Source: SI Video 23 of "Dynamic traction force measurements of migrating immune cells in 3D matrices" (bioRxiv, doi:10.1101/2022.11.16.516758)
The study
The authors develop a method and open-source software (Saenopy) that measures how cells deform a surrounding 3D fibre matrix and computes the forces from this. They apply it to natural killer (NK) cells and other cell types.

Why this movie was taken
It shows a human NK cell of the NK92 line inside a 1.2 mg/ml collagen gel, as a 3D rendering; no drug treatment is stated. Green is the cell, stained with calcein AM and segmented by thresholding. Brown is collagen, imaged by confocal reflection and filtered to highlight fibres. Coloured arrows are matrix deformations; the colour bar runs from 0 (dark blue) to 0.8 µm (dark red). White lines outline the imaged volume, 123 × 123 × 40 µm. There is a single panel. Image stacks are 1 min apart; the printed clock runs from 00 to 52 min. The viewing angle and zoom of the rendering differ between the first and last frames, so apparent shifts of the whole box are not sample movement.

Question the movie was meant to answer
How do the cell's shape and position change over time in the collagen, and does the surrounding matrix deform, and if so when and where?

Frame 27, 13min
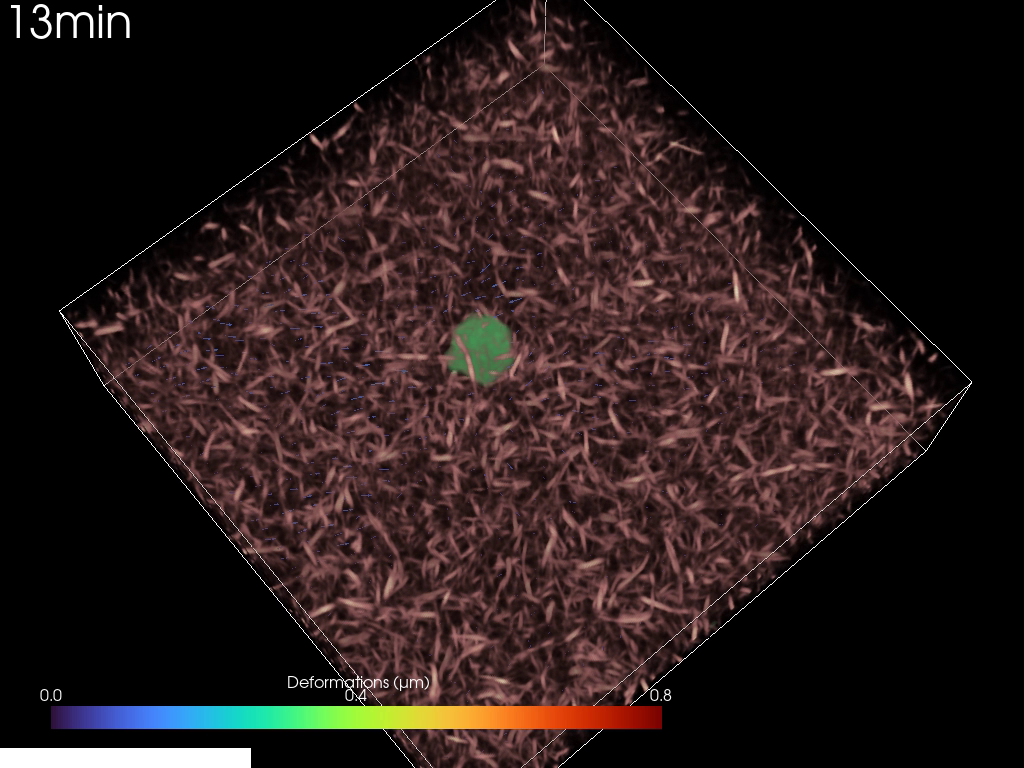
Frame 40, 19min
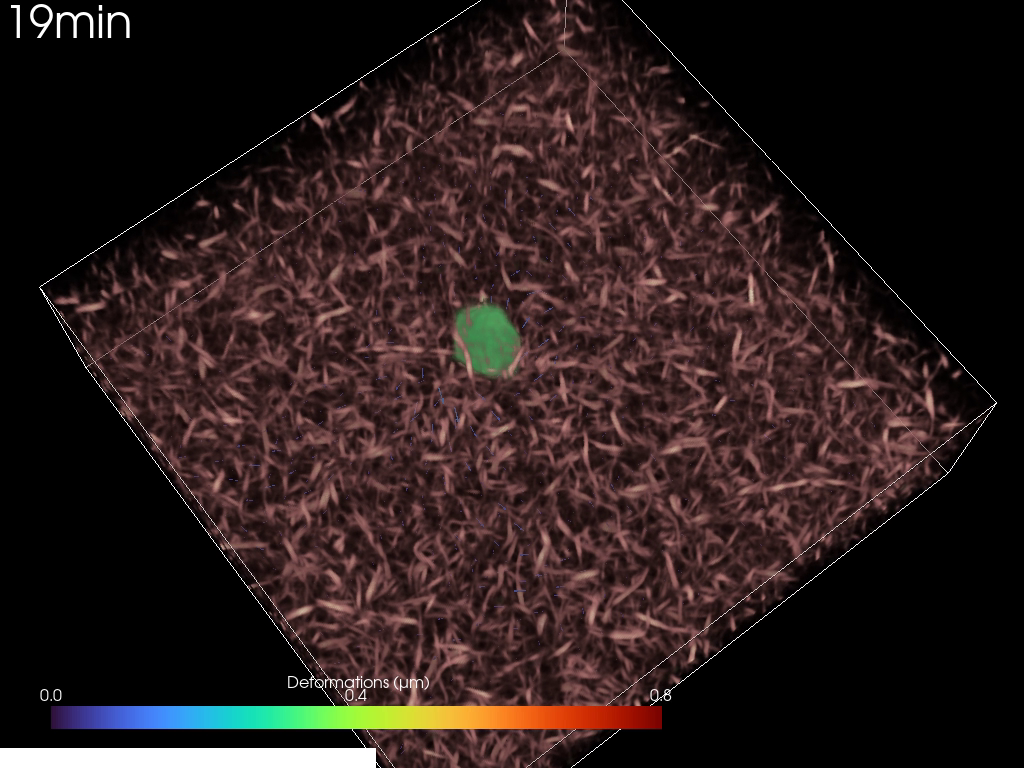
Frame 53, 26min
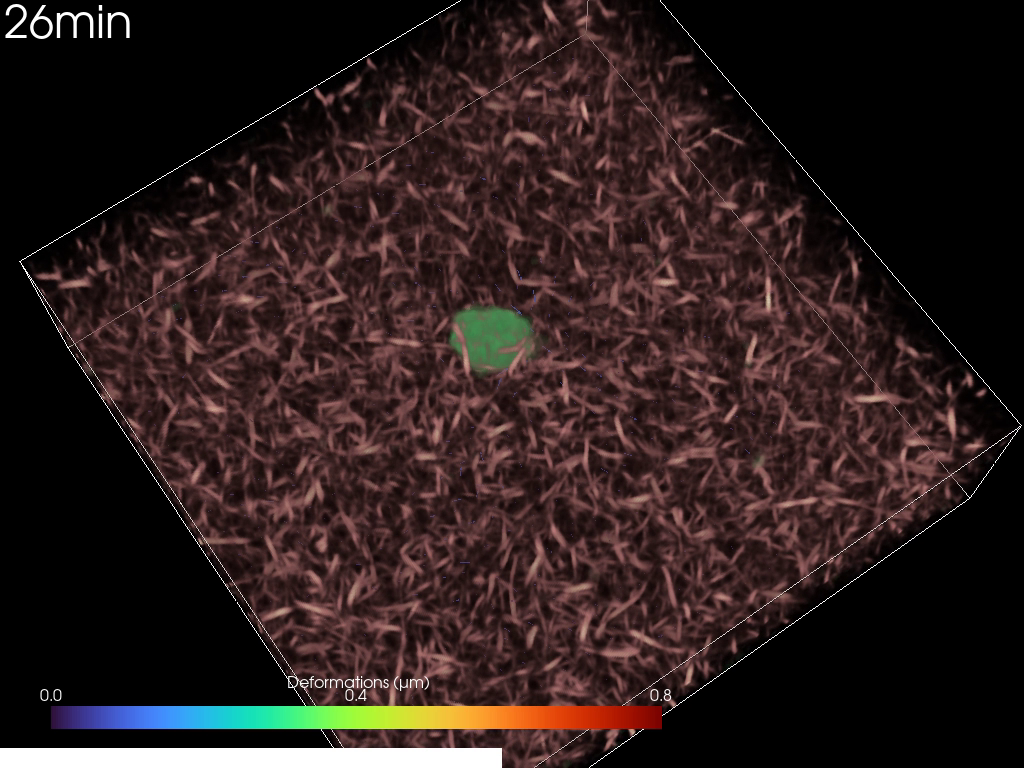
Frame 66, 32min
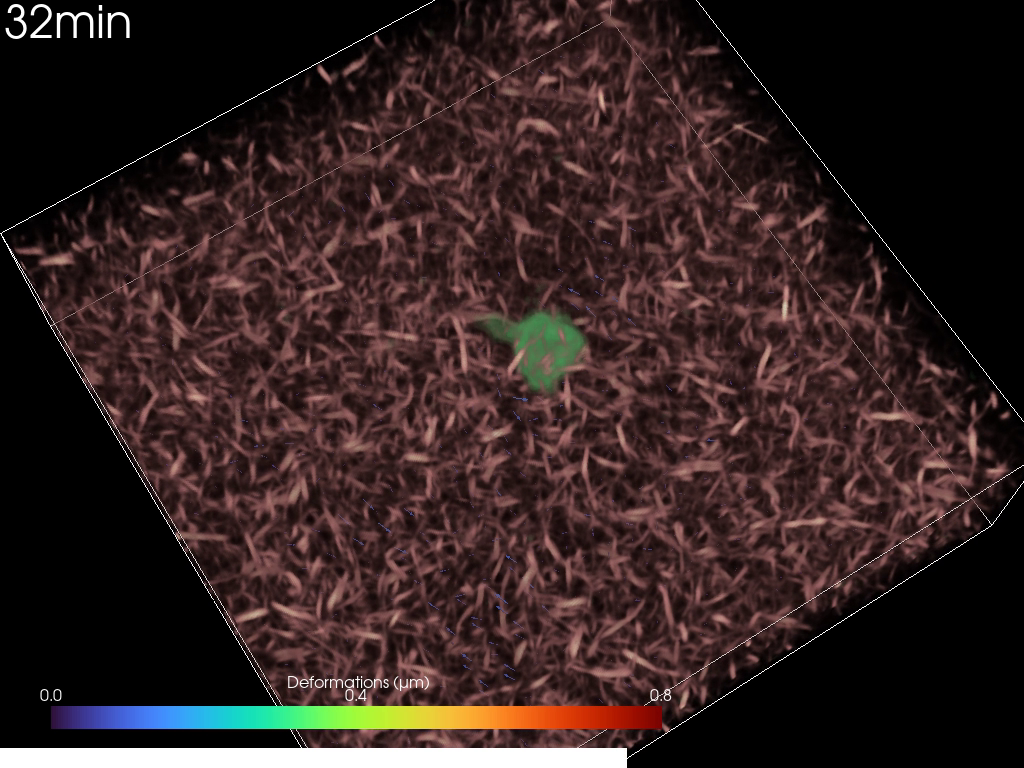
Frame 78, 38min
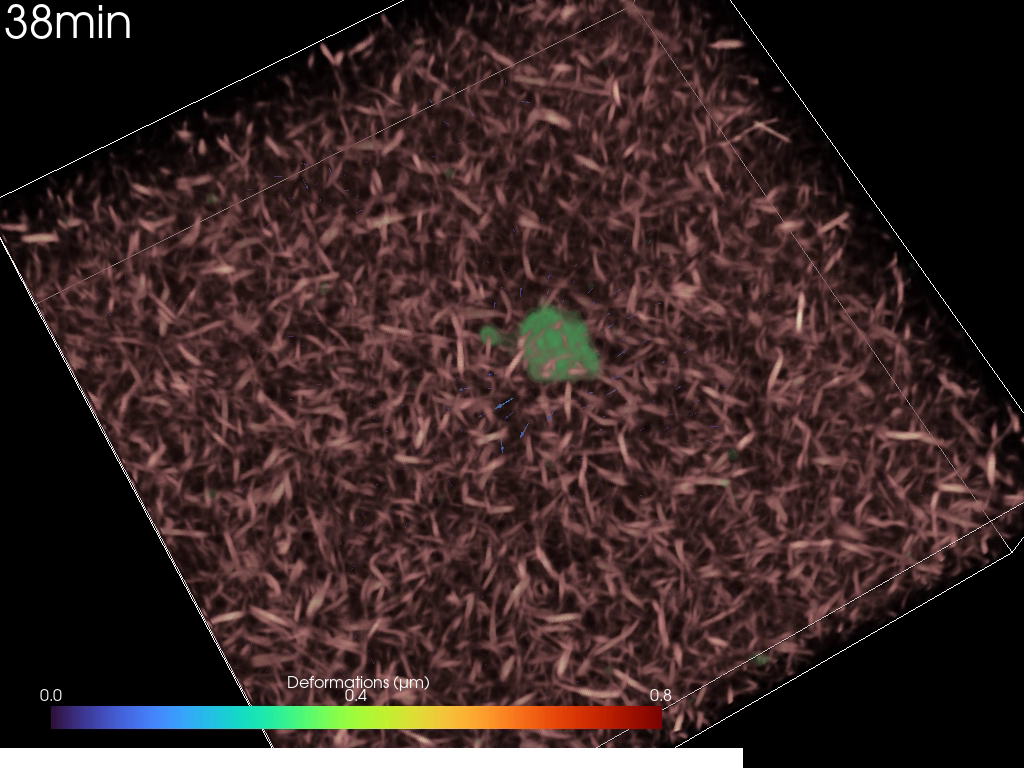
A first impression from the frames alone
The pull starts ahead of the new lobe and becomes two-sided one minute later. Seen: at 28 min, with the cell split into two lobes by a waist, detectable shifts lie mainly ahead of the front lobe and point toward the cell. At 29 min, with most of the body through and a tail behind, fibres ahead and behind move inward. Inference: the front grips first and the rear is loaded only as the body is dragged through, a front-first sequence rather than contraction of the whole cell at once. It is one event sampled once a minute, so the order rests on a single interval.

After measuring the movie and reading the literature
Front-first pull in one squeeze is not established
In one crossing by one natural killer cell, the drawn arrows show fibres ahead being tugged a minute before both sides are, but the fibres' own lead is within the movie's ordinary scatter, and none of four other bursts measured in two other movies had a minute of front-only pull.

The test that would decide the order, 3D imaging of crossings every 5-10 s with a nuclear label, cannot be run on these files. What follows rests on one crossing by one NK cell sampled once a minute, with partial checks in other movies.

The cell sits nearly round for about 26 min, pushes out a lobe, forms a waist, and moves its body through, leaving a tail. The drawn arrows are as the reader described: at 28 min 41 objects ahead, 15 to the sides, 19 behind; at 29 min 126, 29 and 143. The rear is weak at 28 min, not silent. Similar arrow coverage appears at 1, 2, 6 and 22 min without a crossing.

I then followed the collagen itself. In the zone of the 29-min arrows, front and rear moved in by 0.40 and 0.65 px. No other minute exceeds either, but one ties the rear; in a closer ring the front is the highest of all minutes while the rear is inside the scatter. A two-sided pull at 29 min is therefore likely. At 28 min the front lead (0.22-0.36 px, rear 0.01-0.03) is 1-2 SD and one to three other minutes exceed it. In favour of the reader, the front zone also moved at 27 min (0.23 px) and the rear did not.

Among four other bursts measured in two movies, 0 of 4 show a front-only minute. In SI Video 20 both poles rise in the first strong minute, but the front is larger then and in the three minutes before, so a front bias is not excluded. In SI Video 21, sampled at 10 s, three usable episodes start at front and rear within 10-70 s, with the rear at or before the front by 25% rise; by absolute displacement the front is slightly ahead in one. That is one plane of a blebbing cell. SI Video 30 was only viewed and shows one- and two-sided patterns alternating.

My reading, inferred: one contractile burst sampled while it rises, one side passing the floor first. Cause, adhesion and nuclear passage are untested. Whether arrows show totals or minute-to-minute changes is unresolved: about half the displacement returned by 31 min.

The paper reports bursts through constrictions, and its Fig. 2a,b plots both poles growing together, front stronger at 4 min; it gives no front/rear timing in what I read, and a force resolution of about 30 µm, too coarse to separate the lobes' forces. Other figures and SI figure images were not opened. Front pulling then rear pushing is described in cancer cells, grip then contraction in a model.

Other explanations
1. Front grips first, rear loaded about 1 min later (the reader's reading). For: arrows (1 of 1 crossing here), sign of the fibre shift at 27-28 min, front-larger start in SI Video 20. Against: lead within the scatter; 0 of 4 other bursts front-only; SI Video 21 25% rise times front/rear 14.50/14.33, 28.17/27.00, 38.50/38.33 min. Probability 0.25 in this event; as a general rule, lower.
2. The 28-min arrows are an unrelated fluctuation. For: similar counts at 1, 2, 6, 22 min. Against: they point at the lobe that has just grown. Probability 0.15.
3. Drift or view rotation as the sole cause of the 29-min field: unlikely, since opposite inward motion remains after removing global motion and same-minute pairs give at most 0.10 px.
Caveat on arrow type, unresolved: if arrows show total deformation, the 30-min fibres should return fully. They returned rear 0.14 of 0.65 px at 30 min and about half (0.33) by 31 min; front 0.24 of 0.62 px in the arrow zone, 0.47 of 0.96 px in the ring by 31 min. With 0.16-0.19 px scatter this hints at minute-to-minute arrows, as SI Video 30's legend states for its own arrows, but does not settle it.

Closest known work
Nearest: the source paper, 10.1101/2022.11.16.516758 (opened; Fig. 2). Same cell line and gel concentration, two-sided inward bursts during constriction, front stronger at 4 min in its Fig. 2b. Left as new: only an explicit claim on front/rear timing, which these data do not support.
PMC9839348 (passages): Toxoplasma in fibrin pulls matrix in from anterior, posterior and sides at a ring where its body is constricted, about half the events arising within one 1.6 s volume; simultaneous, other organism.
PMC11338266 (passages): MDA-MB-231 cells first pull the nucleus into the channel, then push from the rear; similar order, inferred from nuclear shape, and a rear push rather than rear fibres pulled in.
PMC7480866 (passages): push-pull model, protrusion tip adheres, then global contraction; simulation.
PMC6414652 (search abstract only): fibre stretch and sudden recoil drive migration; different sequence.
Searches found no front/rear onset measurement for immune cells in 3D collagen; only the openly licensed part of the literature was searched.

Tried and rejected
Ring measure: its background includes rear fibres that move, so it probably underestimates the rear at 29 min; replaced by an arrow-zone mask. That mask comes from frame 59, which favours finding the 29-min shift. DIC cross-correlation returned NaN, not used; direct comparison with a start frame replaced it. The 25% rise is relative to each side's own maximum, and the front maxima are larger, which biases towards an early rear. In the 28-min DIC episode the early rear rise coincides with a large side signal and may be spill-over. The 32-min DIC episode lost tracking and was dropped. Front and rear in DIC may share far-field fit error (residual 0.1-0.35 px, signals 0.4-1.9 px), which would make them look synchronous; DIC side motion is as large as front and rear. Automatic direction counting in SI Video 30 failed (locked on a corner) and is discarded.

